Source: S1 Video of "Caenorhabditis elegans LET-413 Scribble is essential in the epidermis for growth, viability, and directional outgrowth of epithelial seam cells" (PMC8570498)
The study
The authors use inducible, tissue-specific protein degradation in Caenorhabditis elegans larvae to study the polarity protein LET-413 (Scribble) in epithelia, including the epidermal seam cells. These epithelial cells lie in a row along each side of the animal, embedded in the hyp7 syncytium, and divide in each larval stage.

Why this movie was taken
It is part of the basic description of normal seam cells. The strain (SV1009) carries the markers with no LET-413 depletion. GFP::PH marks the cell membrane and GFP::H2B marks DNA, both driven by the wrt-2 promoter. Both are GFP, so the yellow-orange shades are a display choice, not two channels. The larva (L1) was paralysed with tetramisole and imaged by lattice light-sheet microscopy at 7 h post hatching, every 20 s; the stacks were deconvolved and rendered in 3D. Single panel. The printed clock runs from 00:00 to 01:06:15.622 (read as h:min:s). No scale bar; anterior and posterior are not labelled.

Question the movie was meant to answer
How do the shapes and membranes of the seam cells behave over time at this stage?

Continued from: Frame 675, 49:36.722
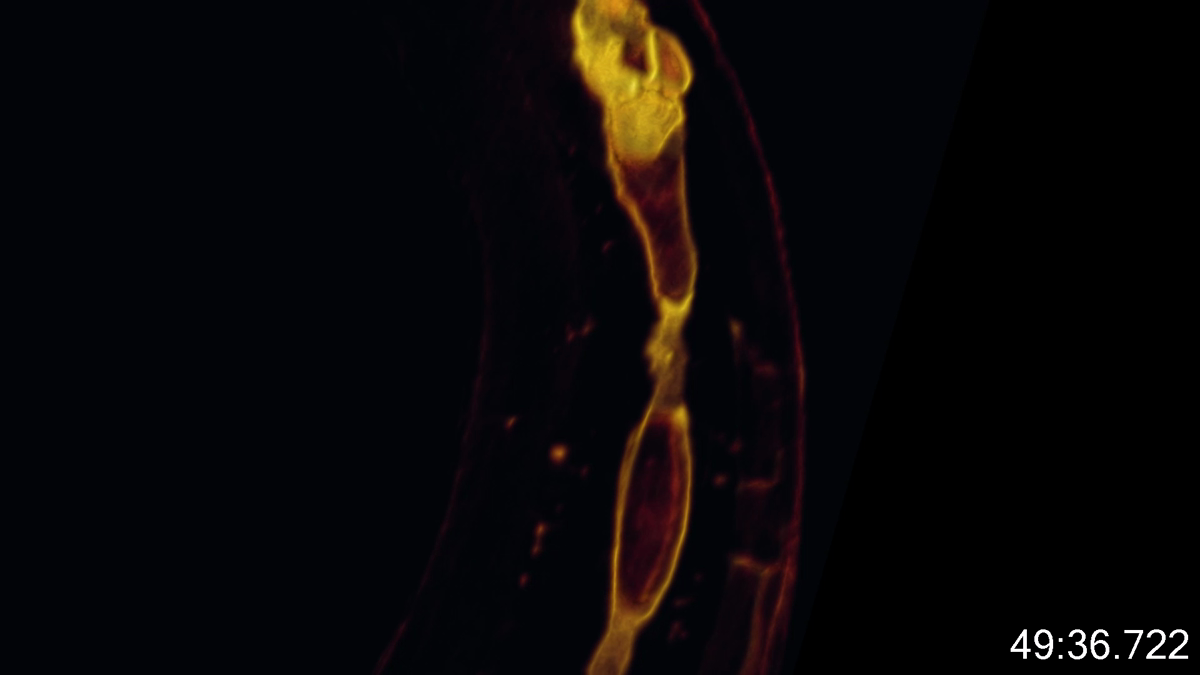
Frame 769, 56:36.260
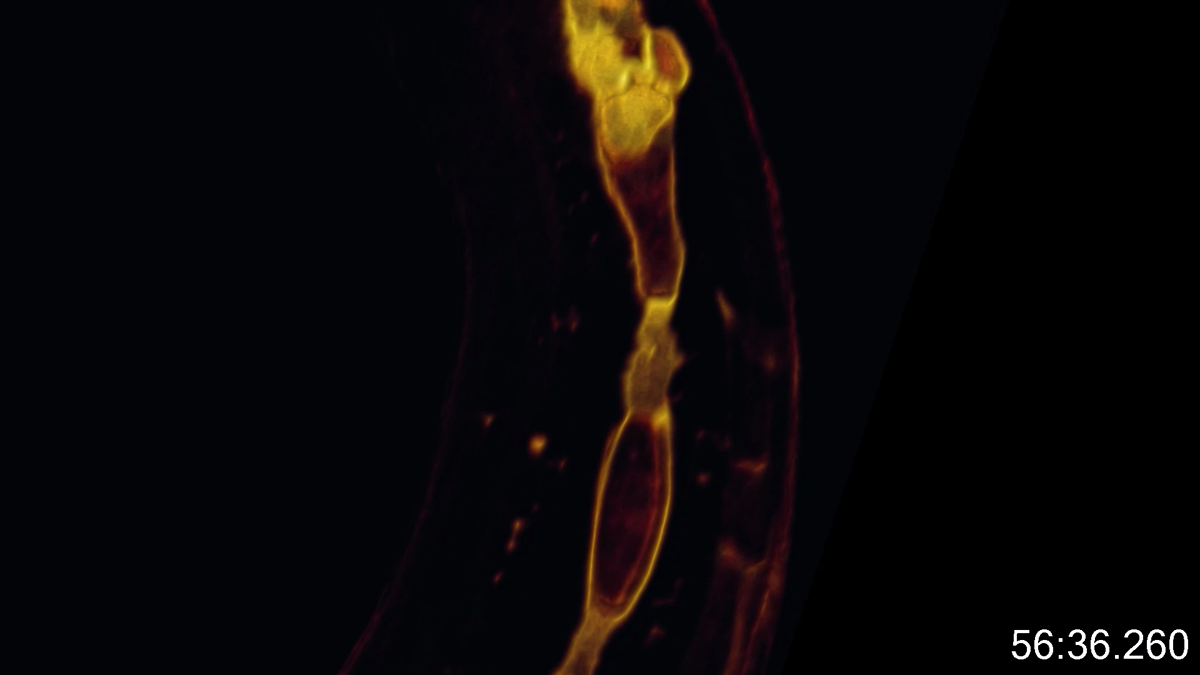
The spindle-shaped seam cell is now widening the bridge instead of lengthening it, turning a thin strand into a broad sheet. Its earlier lobed ruffle sinks back by about 53 minutes, when small spikes appear on the opposite flank. The process then fills out, including the narrow neck beside the cell body, and is now roughly half again as wide there, with a ragged free edge. The bright GFP::PH crease fades into a more even surface, so stacked membrane is probably being unfolded into the sheet. Actin-driven ruffling could spread it sideways, though delivery of new membrane is also possible.

The join holds at nearly the same distance from the cell body. Its bright line has flattened across a squarer tapered-cell end, so the cup I noted did not persist and does not support spreading around that tip. Two apposed ends remain distinct, with no sign of fusion.

Farther up the row, the cap shifts mainly with the animal and does not advance.

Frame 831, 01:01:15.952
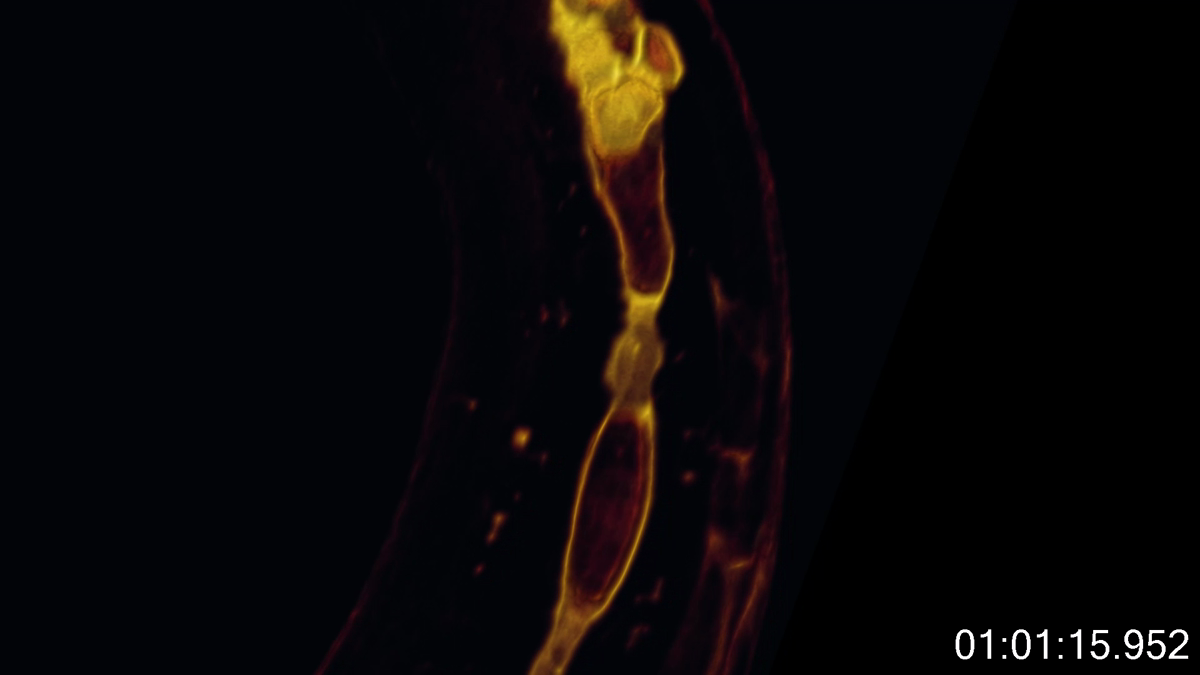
The spindle-shaped seam cell withdraws its fine protrusions and redistributes its process around a contact that holds and slightly widens. The small spikes switch flanks within the first minute and are gone by about 58 minutes, leaving a smoother column. From about 59:30 the middle of the process swells into rounded lobes, first mostly on one side and then on the other, while the neck beside the cell body narrows again. My earlier "broad sheet" was therefore a passing state. Cortical contraction could squeeze the neck and push cytoplasm into the middle, with weaker local actin protrusion rounding the edges, but neither is labelled.

The end at the join now flares to meet the tapered cell, and the bright GFP::PH line spans a little more of that cell's rounded end. This fits slow sideways growth of adhesion, though slight body rotation could contribute. The distance from join to cell body is unchanged, and the two ends remain separate.

Farther up the row, the cap does not advance.

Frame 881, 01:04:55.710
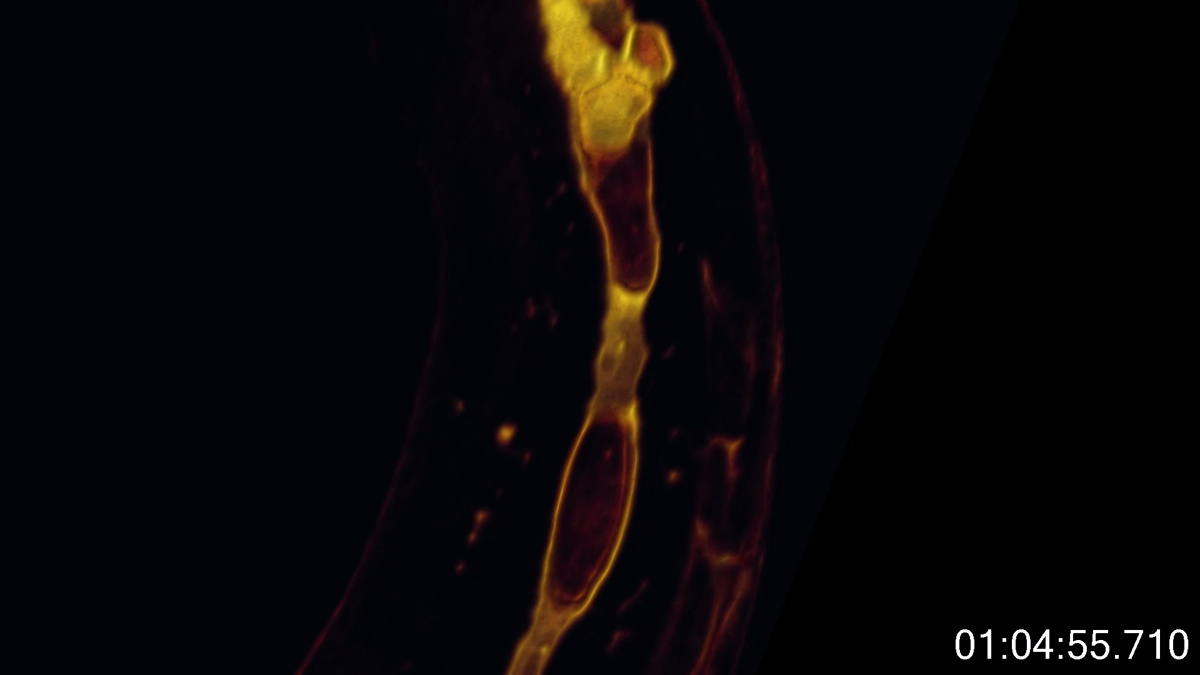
The spindle-shaped seam cell evens out its process, so the swollen middle and squeezed neck I described were, like the broad sheet before them, a passing state. The lobes shrink first: by about 62 minutes they are reduced to a small point on one flank, and by about 63 minutes the outline is much straighter. A weaker ruffle returns briefly on that flank, then subsides. Meanwhile the neck beside the cell body and the constriction just behind the join both fill out, leaving a more uniform column. Cytoplasm and membrane are probably moving from the middle toward both ends as cortical tension relaxes there, though neither actin nor myosin is labelled.

The join stays broad and bright with GFP::PH, at nearly the same distance from the cell body, and the tapered cell keeps a separate rounded end. The adhesion therefore tolerates this reshaping, still with no sign of fusion. A small, dim oval near one flank at the end could be a membrane fold or an enclosed pocket.

Farther up the row, the cap moves only with the animal.

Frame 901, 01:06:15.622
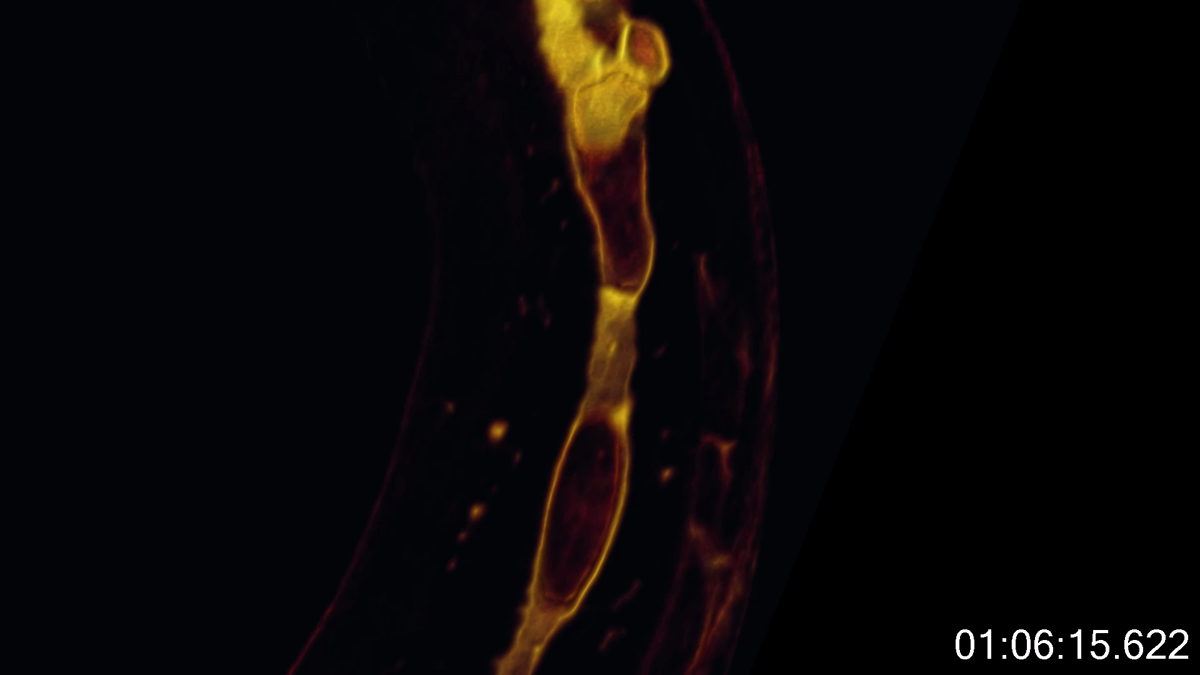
The spindle-shaped seam cell straightens its process further, ending the movie with a nearly parallel-sided column joined to its neighbour. Its middle narrows slightly in the first 40 seconds, and its angular flank then flattens in the last 40. The dim oval fades within about 20 seconds and faint lengthwise creases take its place, which favours a transient membrane fold over a lasting enclosed pocket. GFP::PH also becomes brighter at one shoulder, where process meets cell body, so surplus membrane may be gathering there as the column tightens. Cortical tension is a likely cause, but it is not measured here.

The bright join still spans the tapered cell's end, at an unchanged distance from the spindle-shaped cell's body, and both ends remain distinct. Overall, these normal seam cells close their gap within about 15 minutes, then spend most of the hour widening and holding the contact while the membrane beside it keeps remodelling. Whether a mature apical junction has formed cannot be read without a junction marker.

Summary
Seam cells keep an epidermal row continuous by reaching across gaps and then remodelling the new contact. The movie starts with a tapered cell separated from its spindle-shaped neighbour, probably where a daughter has left by fusion; that departure was not seen. The spindle-shaped cell did most of the reaching across this gap, extending a tip in uneven bursts. By about 12 minutes only a cleft remained, and from about 14 minutes a thin GFP::PH-labelled bridge joined the cells. The bridge wavered, thickened abruptly near 20 minutes and became a short front by 33 minutes. From then to 66 minutes it held and widened by about half, while the spindle-shaped cell's process bulged, ruffled, spread and finally straightened at nearly constant length. Meanwhile the tapered cell's narrow neck filled out to more than twice its starting width. Farther up the row, between about 15 and 23 minutes, a finger-like ridge advanced about twice the original gap toward the tapered cell's far end, and a membrane sheet there spread into a stable cap. Actin-driven protrusion followed by adhesion and cortical tension probably explains this sequence, but none of these was labelled.

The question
The movie answers it partly. Normal seam cells extend local protrusions, touch at a point, then broaden the contact. Comparing 00:00, 11:59 and 32:57 shows the gap closing; 32:57, 56:36 and 01:06:15 show a lasting join beside membrane that turns ragged and then smooth. The main cell bodies stay elongated, so most shape change occurs in the processes and the tapered cell's neck. The movie follows one new contact closely, in one paralysed larva, and body movement may alter apparent widths. Without separate membrane, chromatin and junction labels, it cannot establish junction maturity or clearly identify nuclei, and no division is seen.

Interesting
1. The two cells contribute unequally: the spindle-shaped cell advances, while its partner barely lengthens. The older contact at the spindle-shaped cell's far end looks alike, with a thin process meeting a rounded cell end from the same direction, so reaching might be polarised along the row. I am confident of the asymmetry here, not its generality. Lineage tracing with an actin reporter in many gaps would test it.

2. The tapered cell's neck keeps almost the same width until contact and widens steadily afterwards. Adhesion may let cytoplasm and cortex flow toward the join. Widening is clear, though body roll may contribute; the cause is a guess. Volume measurements, a DLG-1 or HMR-1 reporter and laser cutting of the new contact could separate flow, growth and rotation.

3. The ridge that advanced farther up the row later borders a rounded, membrane-bounded profile beside the cap, clear at 56:36 and 01:06:15. It could be a neighbour's process, a departing daughter, a bleb or a Q neuroblast descendant, since wrt-2-driven membrane and histone GFP also marks migrating Q cells beside the seam (PMC6307821). The movement is clear; my confidence in its identity is low. A differently coloured histone, with markers for EFF-1, hyp7 cytoplasm and the Q lineage, would show whether it has a nucleus, fuses or migrates.

